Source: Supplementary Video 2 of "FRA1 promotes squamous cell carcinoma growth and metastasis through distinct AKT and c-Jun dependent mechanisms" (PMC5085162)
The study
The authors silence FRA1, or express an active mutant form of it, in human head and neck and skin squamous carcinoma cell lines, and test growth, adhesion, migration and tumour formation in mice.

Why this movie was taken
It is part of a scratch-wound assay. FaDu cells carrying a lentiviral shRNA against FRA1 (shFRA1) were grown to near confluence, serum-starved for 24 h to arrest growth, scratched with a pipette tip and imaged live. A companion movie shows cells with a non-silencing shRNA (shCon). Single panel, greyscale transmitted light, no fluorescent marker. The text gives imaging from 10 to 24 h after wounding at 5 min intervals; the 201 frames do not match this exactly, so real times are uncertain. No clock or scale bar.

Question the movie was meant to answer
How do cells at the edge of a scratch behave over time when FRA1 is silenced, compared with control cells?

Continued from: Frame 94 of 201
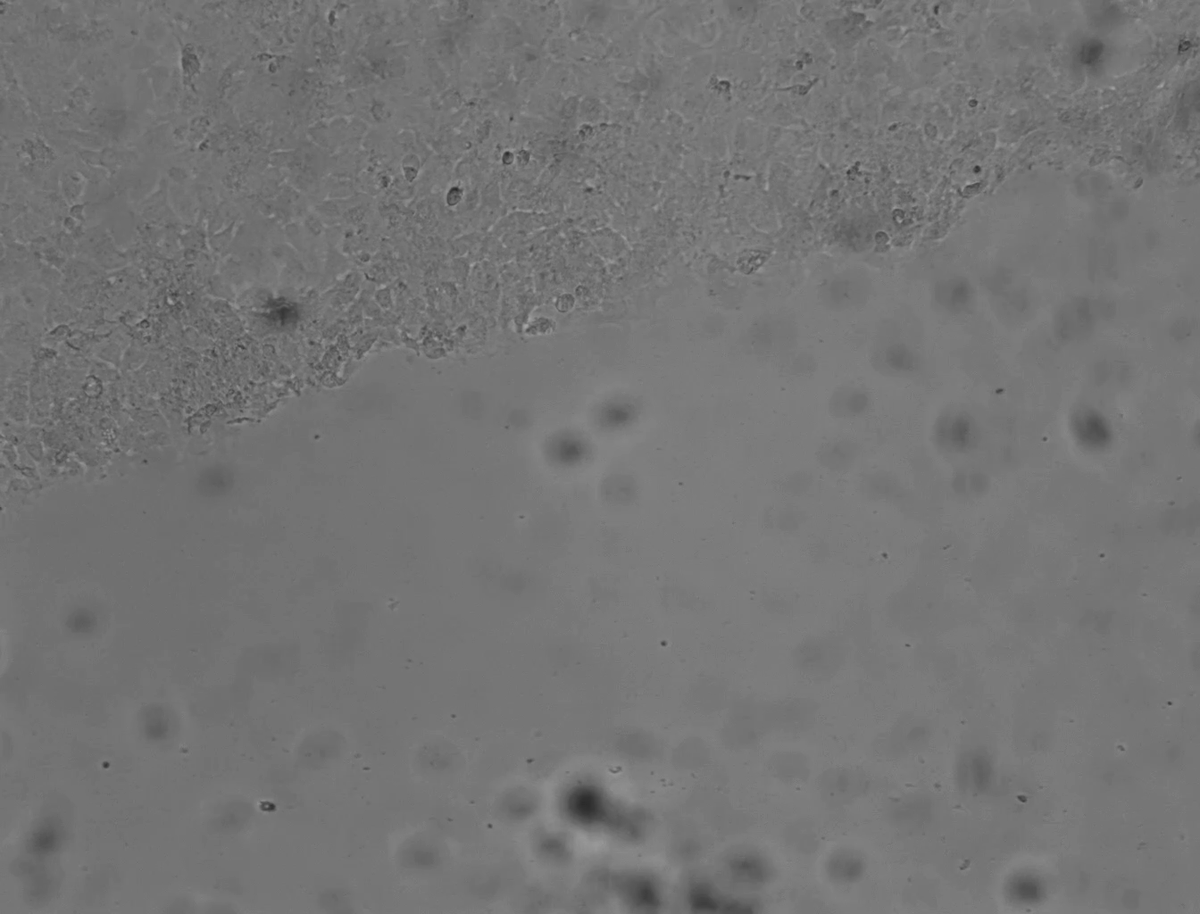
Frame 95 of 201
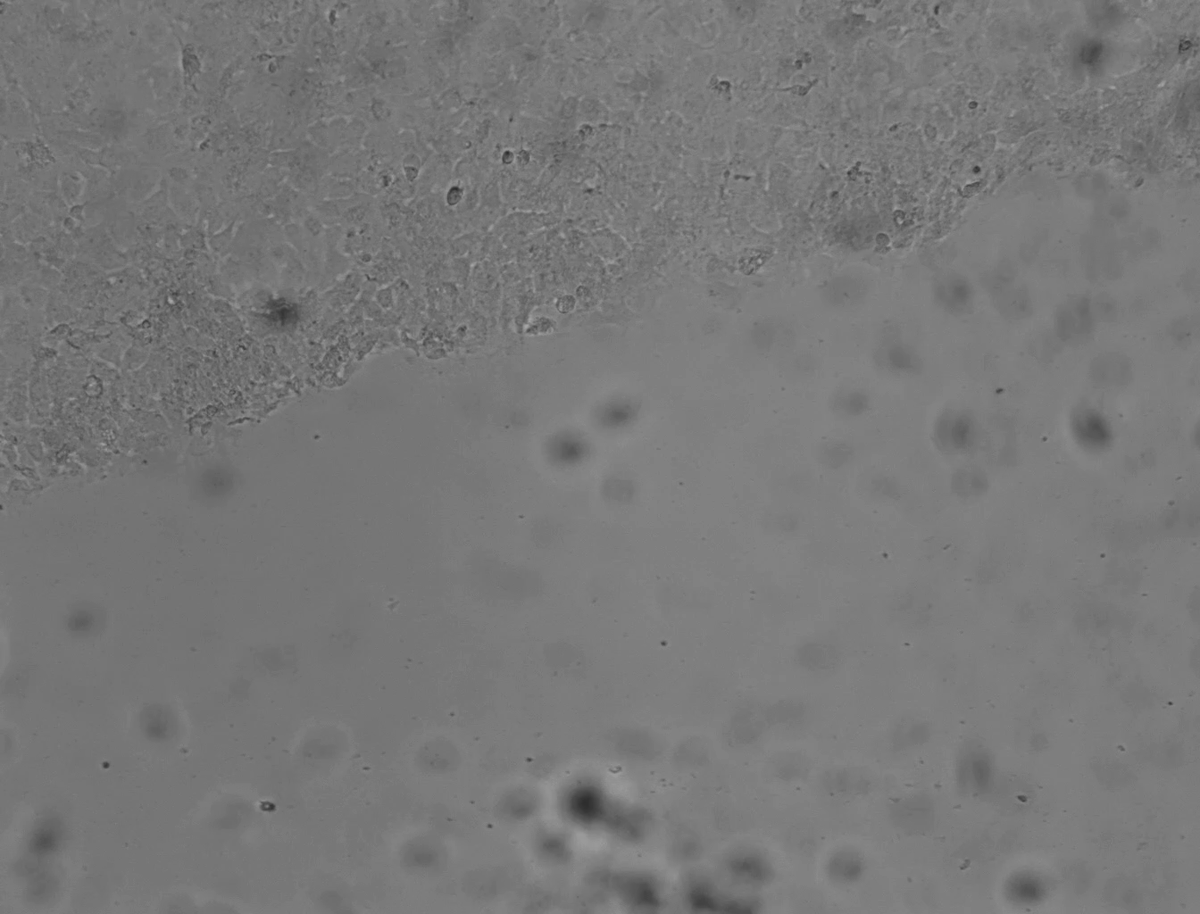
The sheet again makes no visible advance over one frame step, nominally about 5 minutes. Near the near end of the wound, the rough, packed cells at the margin, the flat strip lying along the edge and the smooth concave bay beside it keep their outlines, measured against a speck on the bare surface that also stays put. The rounded cells behind them hold their places and shapes, and no cell divides, detaches or crawls out. Three such steps in a row are what a slow, steady front would give, so they don't show whether adhesion, protrusion or tension sets the pace; lamellipodial cycling too faint or brief to see would also be missed.

Out in the wound, the blurred body that had darkened is already lightening, and the field is brightening again with it. That fits a passing disturbance of light or focus rather than a cell settling for good.

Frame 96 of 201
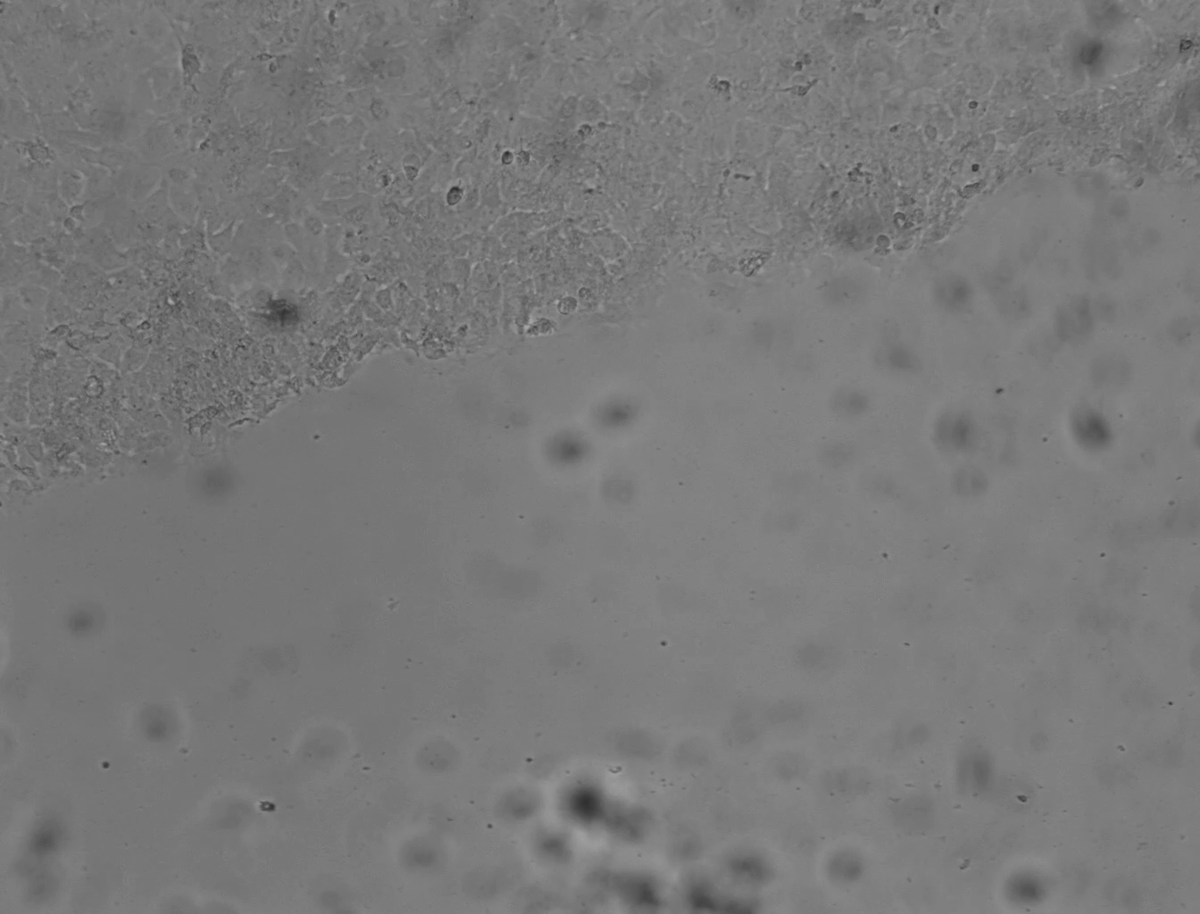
The sheet makes no visible advance over this step, nominally about 5 minutes. At the near end of the wound, the packed marginal cells and the flat strip along their edge keep their distance from a speck on the bare surface, so stage drift isn't hiding movement. The thin veil near the middle and the rounded cells behind it also hold their outlines, and no cell divides or detaches.

The bare surface just ahead of this part of the margin holds only stationary specks and blurred bodies, with no lone cell crawling across it. That fits carcinoma cells still coupled by junctions and closing the gap as a sheet, though a single short step can't separate strong cohesion from weak motility. Slight contrast changes in the wound accompany the continuing recovery of overall brightness, and the blurred body that darkened earlier keeps fading in place.

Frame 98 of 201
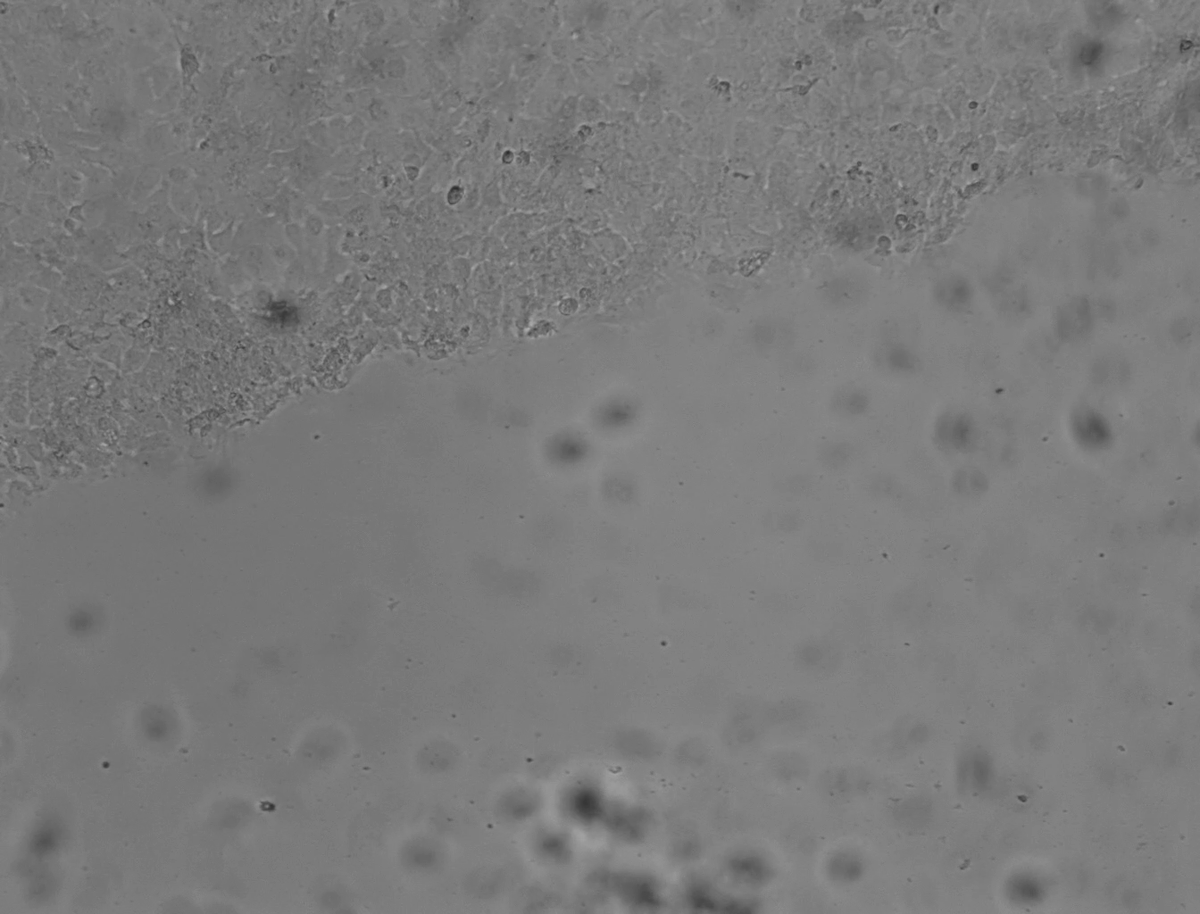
The sheet makes no resolvable advance over these two frame steps, nominally about 10 minutes. The thin veil near the middle, the compact edge cell at the front and the packed cells at the near end keep their outlines, while specks on the bare surface stay put. The rounded cells behind the margin hold their places, and no cell divides, detaches or enters the gap. Slight contrast changes within the sheet are too small to read as rounding or protrusion.

This stillness needn't mean that migration has stalled. Averaged over the movie so far, the margin has moved at roughly 3% of a rounded cell's diameter per frame, so two steps would add only a small fraction of a cell. The same stillness would fit weak protrusion, slow adhesion, contractile tension along the edge or simply a slow, steady creep.

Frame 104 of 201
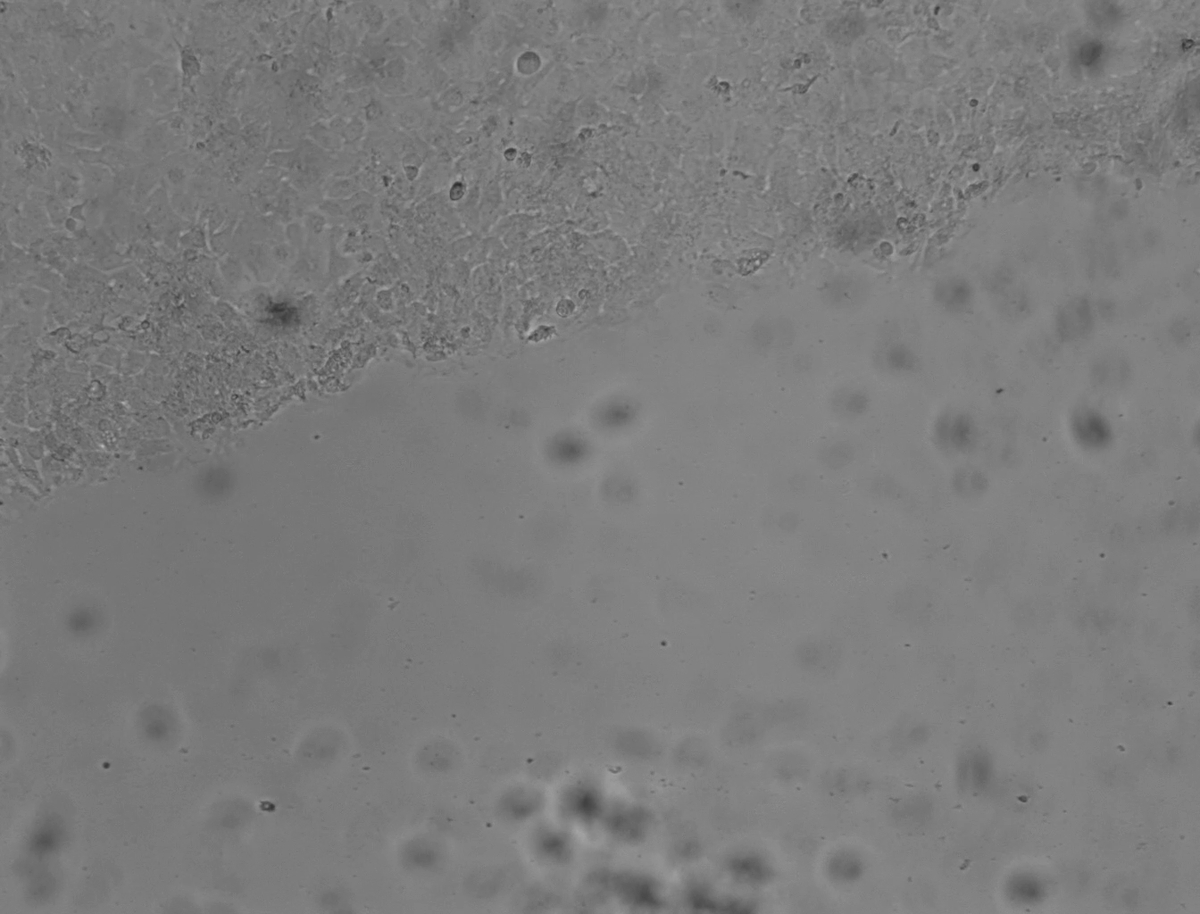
A cell well behind the margin rounds up into a large, smooth sphere. Its outline appears within the flat sheet at frame 101, tightens at 102 and is a sharp sphere by 103, so the change takes roughly two steps, nominally 10 minutes. Because it draws in from a flat cell at the same spot, it is a resident cell rounding up, not a loose cell settling. In other cultured cells, mitotic rounding follows as adhesions loosen and a contractile actomyosin cortex, helped by osmotic swelling, makes the cell spherical (PMC7423972). Early cell death can also begin with rounding, and the smooth outline alone can't separate the two; a split into two daughters or blebbing would. No chromosome bar is evident inside it yet.

The margin barely changes. The middle veil and the bays keep their shape, and no cell enters the wound. Some rounded cells at the edge look paler, but a slight focus shift could explain that, so I don't read it as a change in their state.

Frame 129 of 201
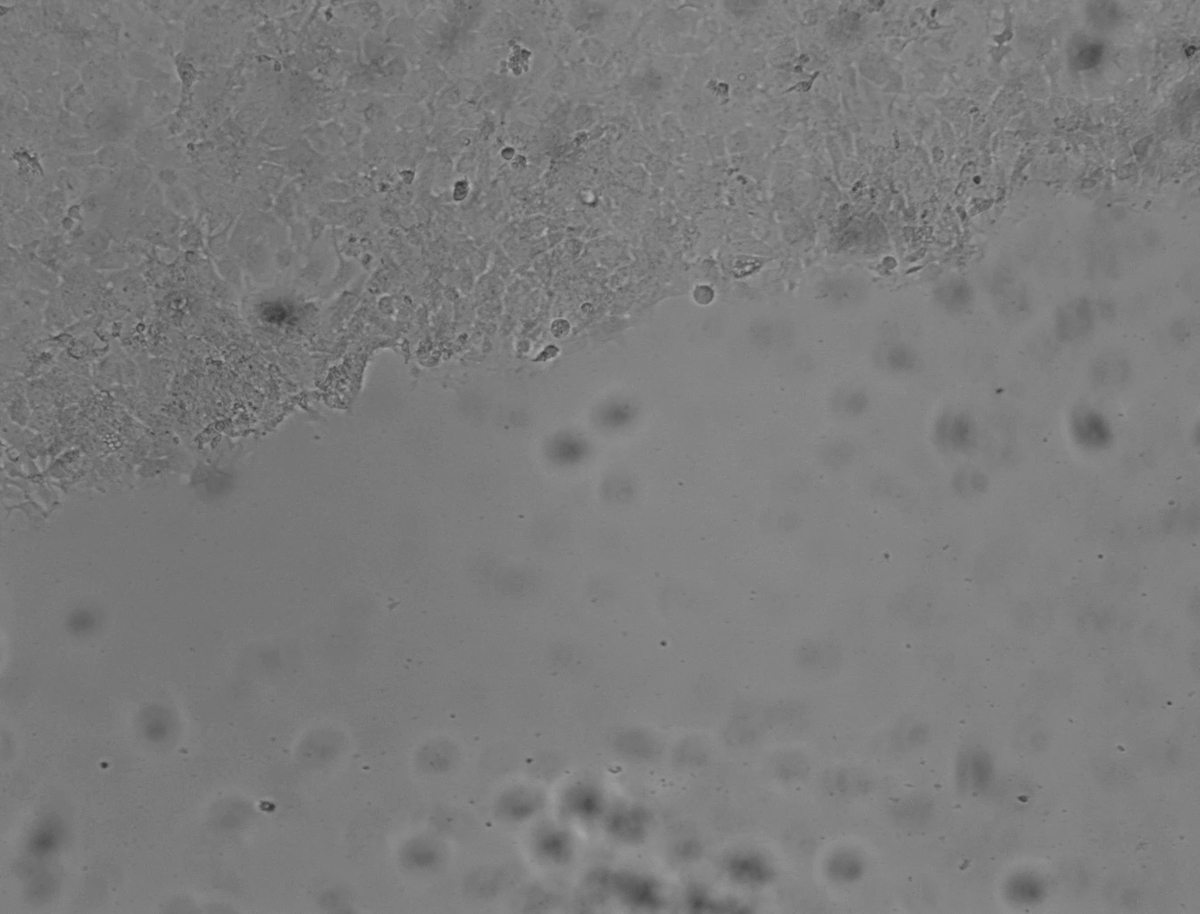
The cell that became a sphere behind the margin dies instead of dividing. It stays smooth for about 14 frames, nominally a little over an hour, then breaks out in blebs at frames 117 to 118 and becomes a loose cluster of small lobes by 120. That abrupt blebbing is typical of apoptosis, perhaps after a stalled mitosis; serum deprivation could contribute. Over the same frames a second cell farther along, also well behind the edge, does the opposite: it rounds by frame 114, splits into two between 116 and 117, and its daughters re-attach as tapered, still-touching cells.

The front becomes more scalloped. Near the packed cells at the near end, a lobe pushes forward while the edge beside it sharpens into a smooth arch, probably protrusion on one side and actomyosin tension across the junctions between. Toward the far end, elongated cells line the edge and thin lamellae extend ahead of them, moving that stretch forward by about a cell diameter.

At the middle veil, a thinly spread edge cell pulls in its lamella and becomes a sphere between frames 126 and 127. Since it rounds where it lay, it is not a loose cell settling; mitosis or death could explain it.

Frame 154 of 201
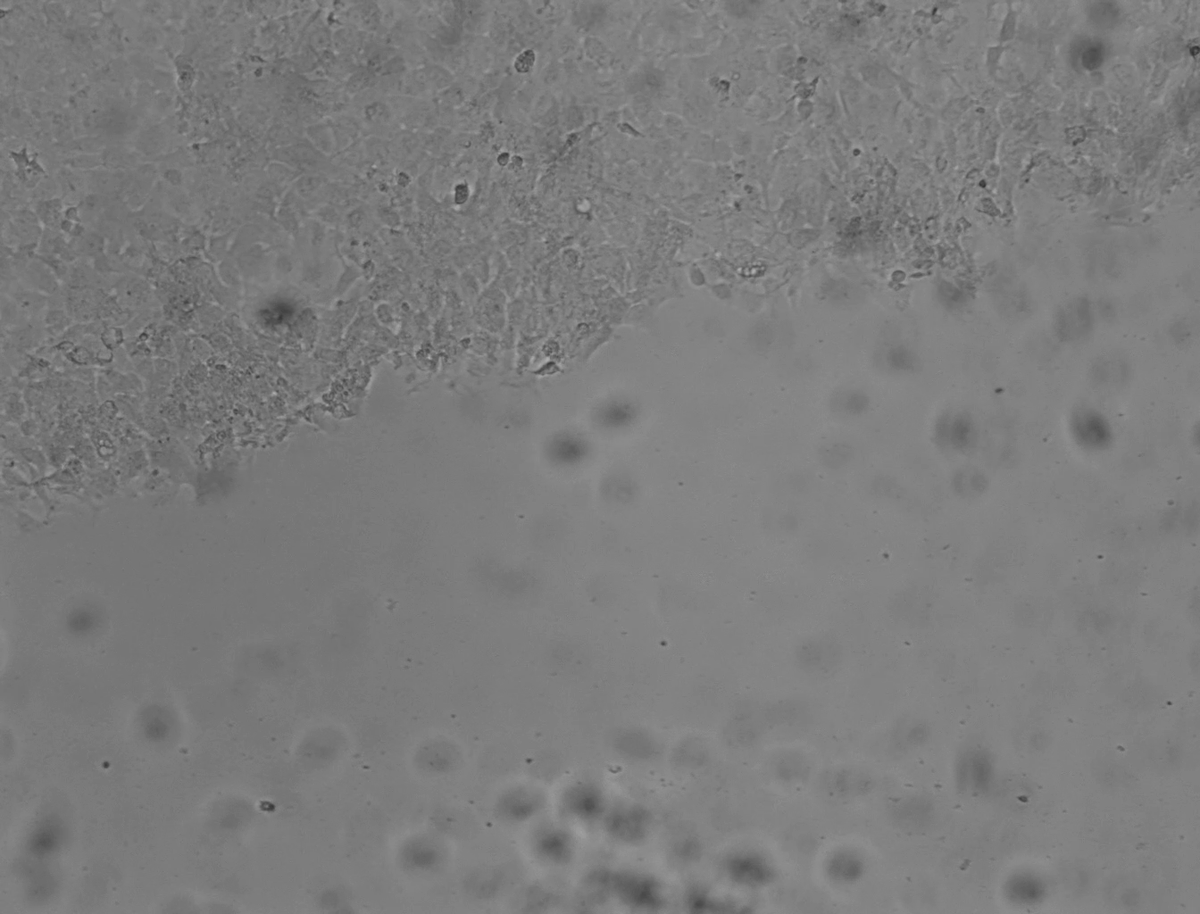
The edge cell that had rounded up at the middle of the front was in mitosis: a dark bar, probably the metaphase plate, crosses it by frame 131, and its sphere splits into two equal, adjoining daughters between frames 135 and 136, some 45 minutes after rounding at the nominal interval. The daughters soon lose their round outline, turn angular and flatten into the margin, presumably as they rebuild integrin adhesions. So rounding withdrew a thin lamella only temporarily. Another cell, behind the far part of the front, also shows a plate and divides around frame 149. By contrast, the blebbed cell well behind the edge never resolves into daughters and becomes a compact, granular mass, which still fits cell death.

The joined front creeps on by a fraction of a cell. The arch beside the near lobe partly fills in, and between it and the daughters a thin lamella develops a taut, nearly straight edge, probably protrusion balanced by actomyosin tension between anchored points. No cell leaves the sheet, and most of the wound remains open.

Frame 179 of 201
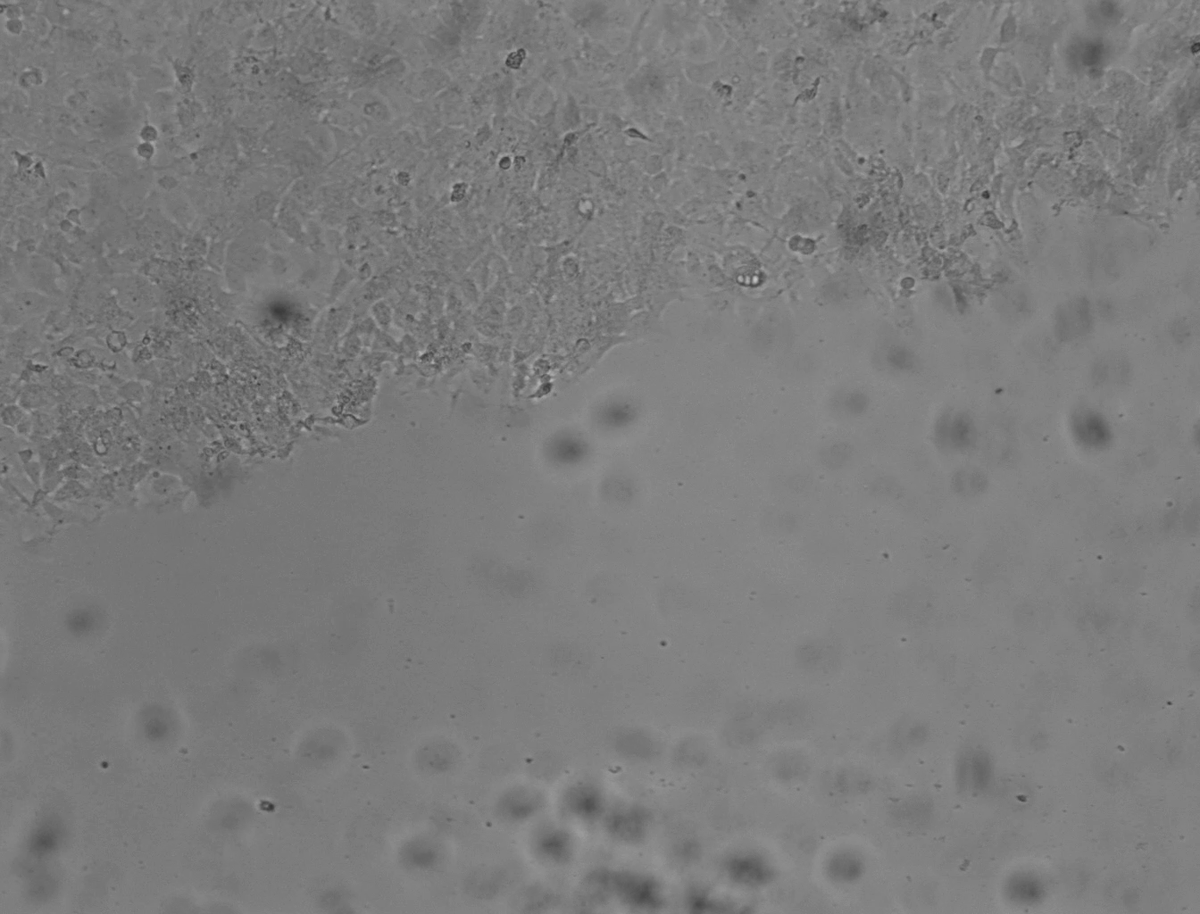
A burst of mitoses shows that the starvation arrest is clearly leaky. Five cells split into two in this interval: one behind the near part of the front around frame 167, and four between 177 and 179, three of them well behind the near part of the front and one close to the margin beside the far cluster. One of these draws in to a tapered body by frame 171, shows a plate and is two equal, touching daughters by 179; its tapered ends probably mark retraction fibres still tethering it to the dish.

A sixth cell, near the far end, divides abnormally. It rounds into a somewhat larger sphere by frame 167, then cleaves between 170 and 171 into at least three, probably four, bodies, which flatten together by 178. Re-spreading argues against apoptotic fragmentation, so this is probably a multipolar mitosis, as described in head and neck tumour lines (PMC2376110).

The earlier daughters at the front are no longer distinct, probably flattened into it. A neighbouring edge cell that has long held small vacuole-like bodies now shows fewer, larger ones, perhaps fused; stress or engulfed debris could explain them.

The joined margin advances by another fraction of a cell: the mid-front lobe pushes out and the far bay partly fills, with no cell breaking away.

